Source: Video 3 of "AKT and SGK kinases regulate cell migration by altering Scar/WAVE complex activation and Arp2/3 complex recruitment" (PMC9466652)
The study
The authors use Dictyostelium cells lacking the kinase PKB/AKT (gene pkbA), the SGK-family kinase PkgB (gene pkgB), or both, and test what these kinases do in pseudopod formation, cell movement and the actin machinery as cells migrate under agarose in a folate gradient.

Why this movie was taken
It is a re-expression test in the double knockout. Three panels are stacked, labelled in the frames: top, pkgB-/pkbA- (double knockout); middle, the double knockout expressing pkbA from an extrachromosomal plasmid; bottom, the double knockout expressing pkgB in the same way. Imaging is DIC (transmitted light), so there is no fluorescent marker and grey levels do not report any protein. The direction of the folate gradient is not marked in the frames. One frame every 2 s; the printed clock runs from 00:00 to 01:18 (min:s). Scale bar 10 µm.

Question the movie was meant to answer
How do the shape, protrusions and movement of double-knockout cells compare with those of the same cells expressing either pkbA or pkgB?

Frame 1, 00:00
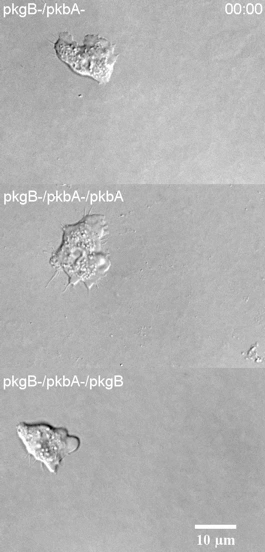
These are three single Dictyostelium amoebae crawling in the thin space beneath agarose, where folate serves as a chemoattractant. From other work, folate receptors signal through G proteins and Ras to PI3K and TORC2. PKB/AKT has a PH domain that binds PIP3 at the leading membrane, whereas PkgB is anchored to the membrane by a lipid; TORC2 and PDK1 activate both. Downstream, Arp2/3-driven actin pushes out pseudopods while myosin II retracts the rear. Blebs, in which pressure lifts membrane off the cortex, are an alternative protrusion under agarose. The experiment asks whether either kinase alone can restore protrusion and movement to cells lacking both.

At the start, the double knockout is compact, about 15 µm long, with several small ruffled lobes along one margin, short spikes at one end and a smooth opposite edge, so no single front dominates. The pkbA-expressing cell is more spread, with thin flaps and fine spikes around much of its edge, either filopodia or retraction fibres. The pkgB-expressing cell is wedge-shaped and looks the most polarized: it extends one rounded lobe free of granules, opposite an edge bearing short fibres. That lobe could be a pseudopod or a bleb; one frame cannot tell, nor show who moves.

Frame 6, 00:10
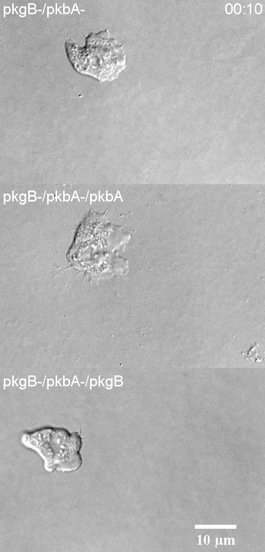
All three cells crawl in the same direction, but pkbA gives the clearest advance so far. Its cell moves about 4–5 µm by pushing out two broad, granule-free flaps separated by a cleft. Fine fibres trail behind as the body draws away, so at least these rear ones are probably retraction fibres still stuck to the substrate.

The double knockout shifts only about 2.5 µm. Its leading margin remains a row of small, jagged projections and none grows into a dominant pseudopod, while one rear corner lags as a horn. It can therefore protrude and retract without either kinase, perhaps lacking the coordination to combine small actin patches into one large front.

The pkgB-expressing cell gains little distance but widens its front: granules fill the first lobe by 00:06, and a clear second lobe expands beside it. The first lobe's edge became angular and spiky, which favours actin-driven growth, though a bleb rebuilding its cortex is possible. Its early polarity has not yet meant faster movement.

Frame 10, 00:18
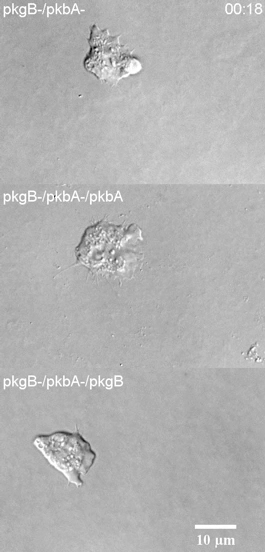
The double knockout now releases its rear and makes a distinct front. Its lagging horn shrinks to a knob by 00:14 and is then absorbed, moving the rear about 4 µm. Meanwhile, a smooth, granule-free lobe swells from the leading side. A bleb is plausible, but growth over several seconds also fits a pseudopod; DIC cannot show whether actin fills it. A second, spiky extension grows sideways, so the cell still lacks a single dominant front.

The pkgB-expressing cell switches fronts: its side lobe lengthens until about 00:14, then narrows and sprouts short fibres, while a thin, angular sheet pushes out between it and the opposite corner. Such a sheet suggests actin-driven spreading. The tapered rear follows by about 3.5 µm.

The pkbA-expressing cell advances about 3 µm, keeping one narrow flap beside a broad, ragged-edged one and drawing out a long rear retraction fibre. Its early lead no longer holds: all three now progress similarly, differing more in protrusion shape.

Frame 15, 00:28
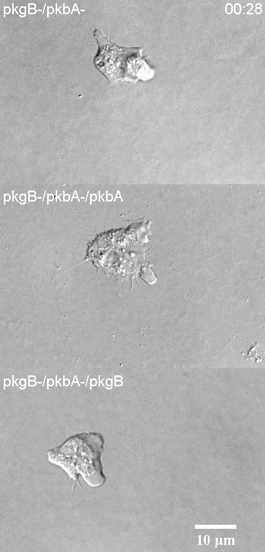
The double knockout commits to one front, so it can polarize without either kinase. Granules fill its first lobe by 00:24 and a fresh smooth cap then swells from the same side, carrying the front about 3 µm forward. Meanwhile its spiky sideways extension loses its spread and thins to a stalk, its tip nearly fixed: probably a failed front still stuck to the substrate while the body pulls away.

The pkgB-expressing cell splits its front. One lobe broadens over several seconds from 00:20, whereas the opposite corner rounds up within about 2 s at 00:26 and flattens by 00:28. That speed and roundness suggest a bleb, though DIC cannot exclude actin-driven growth. The rear advances about 3.5 µm, and the abandoned side lobe shrinks to fibres.

The pkbA-expressing cell's broad flap recedes as a smooth finger emerges beside it from 00:24; its rear tapers, still tethered. All three advance roughly 2–4 µm, so neither kinase yet shows a speed advantage.

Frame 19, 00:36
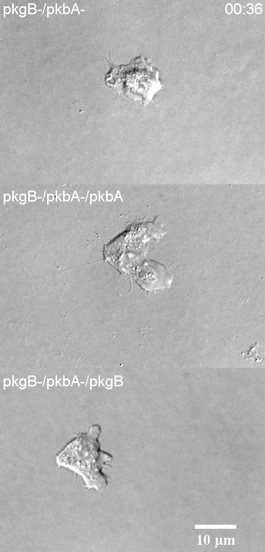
The pkbA-expressing cell now drives one protrusion into a major front. Its smooth finger widens within about 4 s, and granules have entered its base by 00:32, so cytoplasm follows the expanding edge. The older flap also advances, leaving two arms around a deep cleft. Both arms and the rear gain about 4 µm. The trailing fibre's far end stays fixed as it lengthens to about 12 µm, confirming a retraction fibre.

The double knockout does not build on its earlier commitment: its cap roughens by 00:30 and becomes an angular, spiked edge, gaining only 1–2 µm. The failed sideways stalk collapses into fibres and the rear closes in, so retraction still works. The sideways jump at 00:36 is a field shift, since a stationary speck shares it.

The pkgB-expressing cell fragments its front into a spiky middle projection, a ragged corner and a rounded knob, advancing about 2 µm. Here pkbA probably better sustains broad protrusions, but each condition is one cell.

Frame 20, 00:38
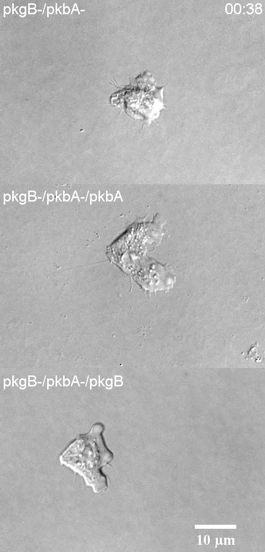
The pkgB-expressing cell reunites its fragmented front: within 2 s a smooth, granule-free zone fills much of the gap between its rounded knob and spiky middle projection, and most of that projection's spikes disappear. The speed and smoothness fit pressure pushing membrane outward at the concave flank, where blebs often start in Dictyostelium, but a thin actin-driven sheet could look the same. Its tapered rear gains just under 1 µm.

The pkbA-expressing cell consolidates its newer arm. Granules now reach close to the tip and its edge turns ragged as it gains about 1 µm, so cytoplasm is still following the protrusion while the rear advances by a similar amount.

The double knockout's large displacement is another field shift, shared by the stationary speck. After allowing for it, the cell pushes a rough lobe about 1 µm sideways while its spiked front gains less and its rear draws in. Protrusion continues without either kinase, but again is split between directions.

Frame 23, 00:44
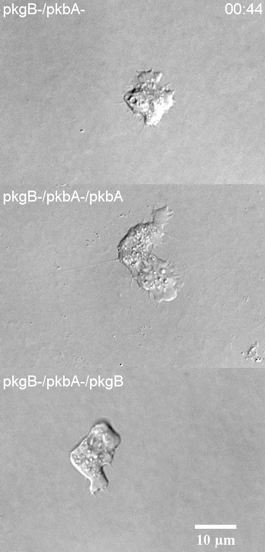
The pkgB-expressing cell now turns its patched front into one blunt lobe. Between 00:38 and 00:40 its concave flank snaps outward by about 2–3 µm into a smooth, clear dome that swallows the rounded knob. This speed and arc-like shape strengthen the case for a bleb. The dome then slows to about a third of that rate while granules fill it and its edge turns angular by 00:44, probably as actin cortex re-forms, though DIC cannot show this. The opposite corner narrows to a fibre-tipped stalk and the rear gains about 2.5 µm, so cytoplasm shifts into the new front.

The pkbA-expressing cell keeps both arms: the older one regrows a clear flap, advancing nearly 3 µm, while the newer one bulges a smooth cap that becomes uneven. Its rear follows by about 2.5 µm.

The double knockout withdraws its rear knob and moves about 2–3 µm without a field shift, since the speck is still. Small spiky projections persist around it, so what it lacks looks less like motility than a single broad front.

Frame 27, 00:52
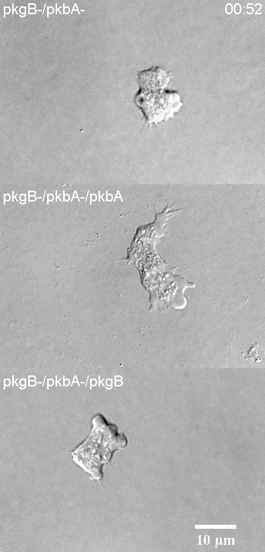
The pkgB-expressing cell breaks from its blunt front with two probable blebs. The front stays angular and gains little until 00:48. A small knob then appears at one corner, and by 00:52 smooth rounded domes cap both corners, 1–2 µm farther out. The fibre-tipped stalk shortens by about 2–3 µm over the same interval, so myosin-driven contraction could be raising the pressure, though DIC shows neither myosin nor cortex.

The pkbA-expressing cell uses different protrusions on its two arms. The older arm's flap narrows as a thin spike lengthens steadily by about 3 µm; outward growth favours a filopodium over a retraction fibre. The newer arm becomes forked, then swells a round lobe within the last 2 s, perhaps also a bleb. Its rear gains about 2 µm.

The double knockout moves 2–3 µm, its granules filling one lobe, now set off by a waist, while its side margin broadens, still spiky. It keeps pace, but with two competing lobes. Blebbing with either kinase restored would mean re-expression does not simply replace blebs with pseudopods.

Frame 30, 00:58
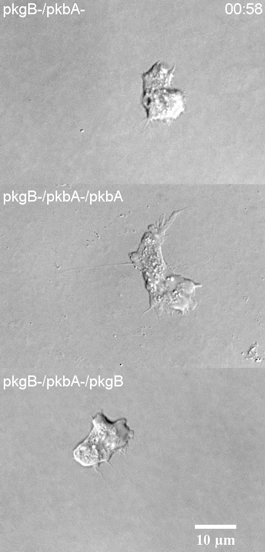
The pkbA-expressing cell resolves its split front in favour of the newer arm. The older arm's flap collapses to a narrow stalk while the tip of its long spike stays nearly fixed, so the spike, probably first a filopodium, now behaves like an anchored retraction fibre. Small knobs appear at the stalk's base, perhaps slack membrane or blebs. The newer arm's round lobe broadens and fills the notch beside it by 00:56, then becomes ragged, advancing about 2 µm.

The pkgB-expressing cell repeats its earlier cycle: one corner dome widens within 2 s across much of the front, then turns spiky and angular by 00:58, as expected if a bleb is rebuilding its cortex. Its rear stalk is absorbed and the rear rounds up, consistent with contraction driving fluid forward.

The double knockout moves least: its rear closes in by roughly 1.5 µm, but its leading side gains only about 0.5 µm. Both spiky lobes and the waist persist, so here retraction outpaces protrusion and competition between fronts remains unresolved.

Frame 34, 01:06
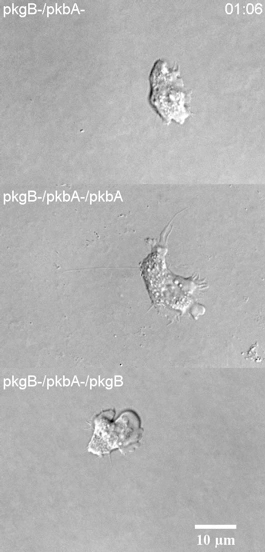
The pkgB-expressing cell blebs again, probably under rising contractile pressure. A smooth cap lifts from one front corner by 01:04 and roughens into spikes by 01:06, while the other corner loses its spikes and rounds into a large clear dome. Its rear speeds up over the same frames, gaining about 3.5 µm overall as the body shortens, which fits contraction driving fluid forward.

The pkbA-expressing cell abandons its older arm: the body withdraws by several micrometres, leaving a tapered stalk with clear knobs at its base and the spike's tip still fixed. The newer arm sprouts fine spikes and, from 01:02, swells a round, necked knob 3–4 µm wide, a likely bleb. Its rear follows by roughly 2.5 µm.

The double knockout partly resolves its competing lobes: the waist fills in, giving one body with a smooth rear and spiky front. Both edges advance about 1.7 µm, but no broad clear front or large dome forms, so what separates it here is mainly protrusion size.

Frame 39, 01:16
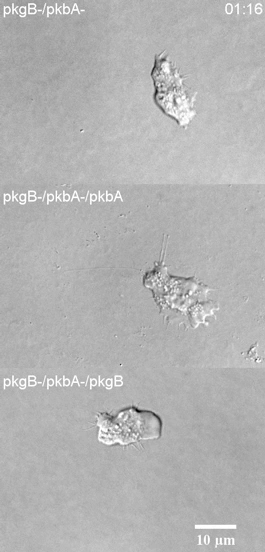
The pkgB-expressing cell now builds its clearest single front. The corner dome that formed by 01:06 turns angular within about 4 s, as a healing bleb would. From 01:10 a small clear tab on its flank then widens into one smooth, granule-free front about 7 µm across. This front advances roughly 0.5 µm/s, speeding up at the end. Growth sustained over several frames fits an actin-driven pseudopod better than a single bleb, although successive pressure-driven expansions could look similar. Its leading edge gains about 4.5 µm, roughly twice the rear, so the cell lengthens.

The pkbA-expressing cell clears its abandoned arm: the anchored spike lets go around 01:10 and its tip retreats several micrometres, leaving thin fibres on a short, knobbed stub. Its round frontal knob turns angular and toothed, gaining about 3 µm, which also suits bleb healing.

The double knockout advances only about 1 µm and lengthens crosswise, with small spikes at both ends. On its leading side, a faint web between fine spikes spreads into a thin flap roughly 4 µm wide. It can therefore extend a thin sheet, probably actin-driven, without either kinase, but this one is smaller than the pkgB-expressing cell's front and carries the body little.

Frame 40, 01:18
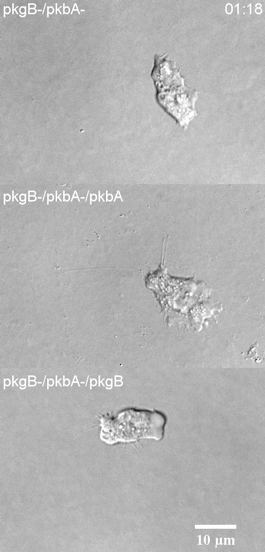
The pkgB-expressing cell keeps driving its broad front, gaining about 1 µm in 2 s while the rear gains about half that. Granules advance roughly 2 µm into the once-clear zone, narrowing it to about 3–4 µm, so cytoplasm is catching up with the edge. The edge goes from a smooth arc to two corners with a shallow dip between them, one corner slightly ahead. Uneven actin growth or partial cortex rebuilding after a bleb could both do this, so the pseudopod reading remains only a preference.

The pkbA-expressing cell extends a thin, clear sheet between previously separate spikes on its flank, probably actin-driven spreading, as its toothed front advances just under 1 µm.

The double knockout shifts only about 0.5 µm and its end spikes shorten, but the web on its leading side becomes one clear flap about 4 µm wide and 2 µm deep. The movie ends with either kinase accompanied by larger protrusions, but the knockout also polarized, crawled and made a small sheet, and one cell per condition cannot establish rescue or rank the kinases.

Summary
In Dictyostelium, folate signalling should activate PKB/AKT through PIP3, TORC2 and PDK1, and PkgB through TORC2 and PDK1. Actin or pressure then extends the front while myosin II retracts the rear. This movie shows only the resulting shapes.

All three cells crawled in one general direction throughout. The double knockout committed to one lobe at 00:28, but its front soon broke into small spiky projections. It had competing lobes by 00:52, merged them by 01:06 and ended with a thin flap only about 4 µm wide. The pkbA-expressing cell pushed out two large arms around a cleft (00:36–00:44), then abandoned the older one (00:58–01:06) and continued behind a wide, toothed front. The pkgB-expressing cell repeatedly swelled smooth domes that became angular within seconds (00:38–01:06), probably healing blebs. From 01:10 it built one broad, clear front, perhaps an actin-driven pseudopod, which granules were entering at 01:18. Protrusion, polarity and rear retraction therefore persisted without either kinase, while large fronts were most evident with one restored.

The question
Partly answered. The double knockout is compact, with small, jagged protrusions (00:44, 00:58). With pkbA, the cell is more spread and makes broad arms and flaps (00:44, 01:18). With pkgB, it makes smooth lobes and finally one blunt front (00:28, 01:18). The largest single patch of new area gained per 2 s is typically 3–4 µm² in the double knockout, about 5 µm² with pkbA and 6 µm² with pkgB.

Between 00:00 and 01:18 the bodies travel about 21 µm (double knockout, corrected for field shift), 27 µm (pkbA) and 21 µm (pkgB, without a speck to check for shift). Over 78 s in the companion movie of deletion strains, a wild-type cell travels about 42 µm with patches of about 10 µm². Protrusion size thus fits partial restoration by either kinase, but movement stays well below that wild-type cell. One cell per condition and unmeasured expression leave rescue unproven.

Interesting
First, front size and speed seem uncoupled here: the double knockout kept pace with the pkgB-expressing cell. Yet in the companion movie they rise together (travel and patch: another double knockout 14 µm and 2–3 µm²; pkgB- 21 and 4; wild type 42 and 10; pkbA- 46 and 12), so this knockout may simply be a fast one. Other work calls PI3K and TORC2 accessory for folate chemotaxis (PMC4021067). Track many cells with an actin reporter.

Second, the pkgB-expressing cell's domes appear within about 2 s, one at a concave flank (00:38–00:40), where blebs preferentially start (PMC5532237), then turn angular. Inside the 01:06 dome an arc remains near the old edge, possibly the abandoned cortex, or scar, that blebs leave (PMC7007555). I am fairly confident of blebs, but not of PkgB's role. Image F-actin and membrane together, and test myosin II inhibition or kinase-dead PkgB.

Third, the double knockout expressing pkgB has the same kinases as a pkbA- cell, yet travels about half as far as the pkbA- cell in the companion movie, with patches half the size. Plasmid dose may not match the native gene, or cells may vary; confidence is low. Measure expression and speed in the same cells. The pkbA-expressing cell's long rear fibre, about 7 µm at 00:28 and 20 µm by 01:06, is no sign of PKB activity: a double knockout in another companion movie trails one of at least 25 µm.

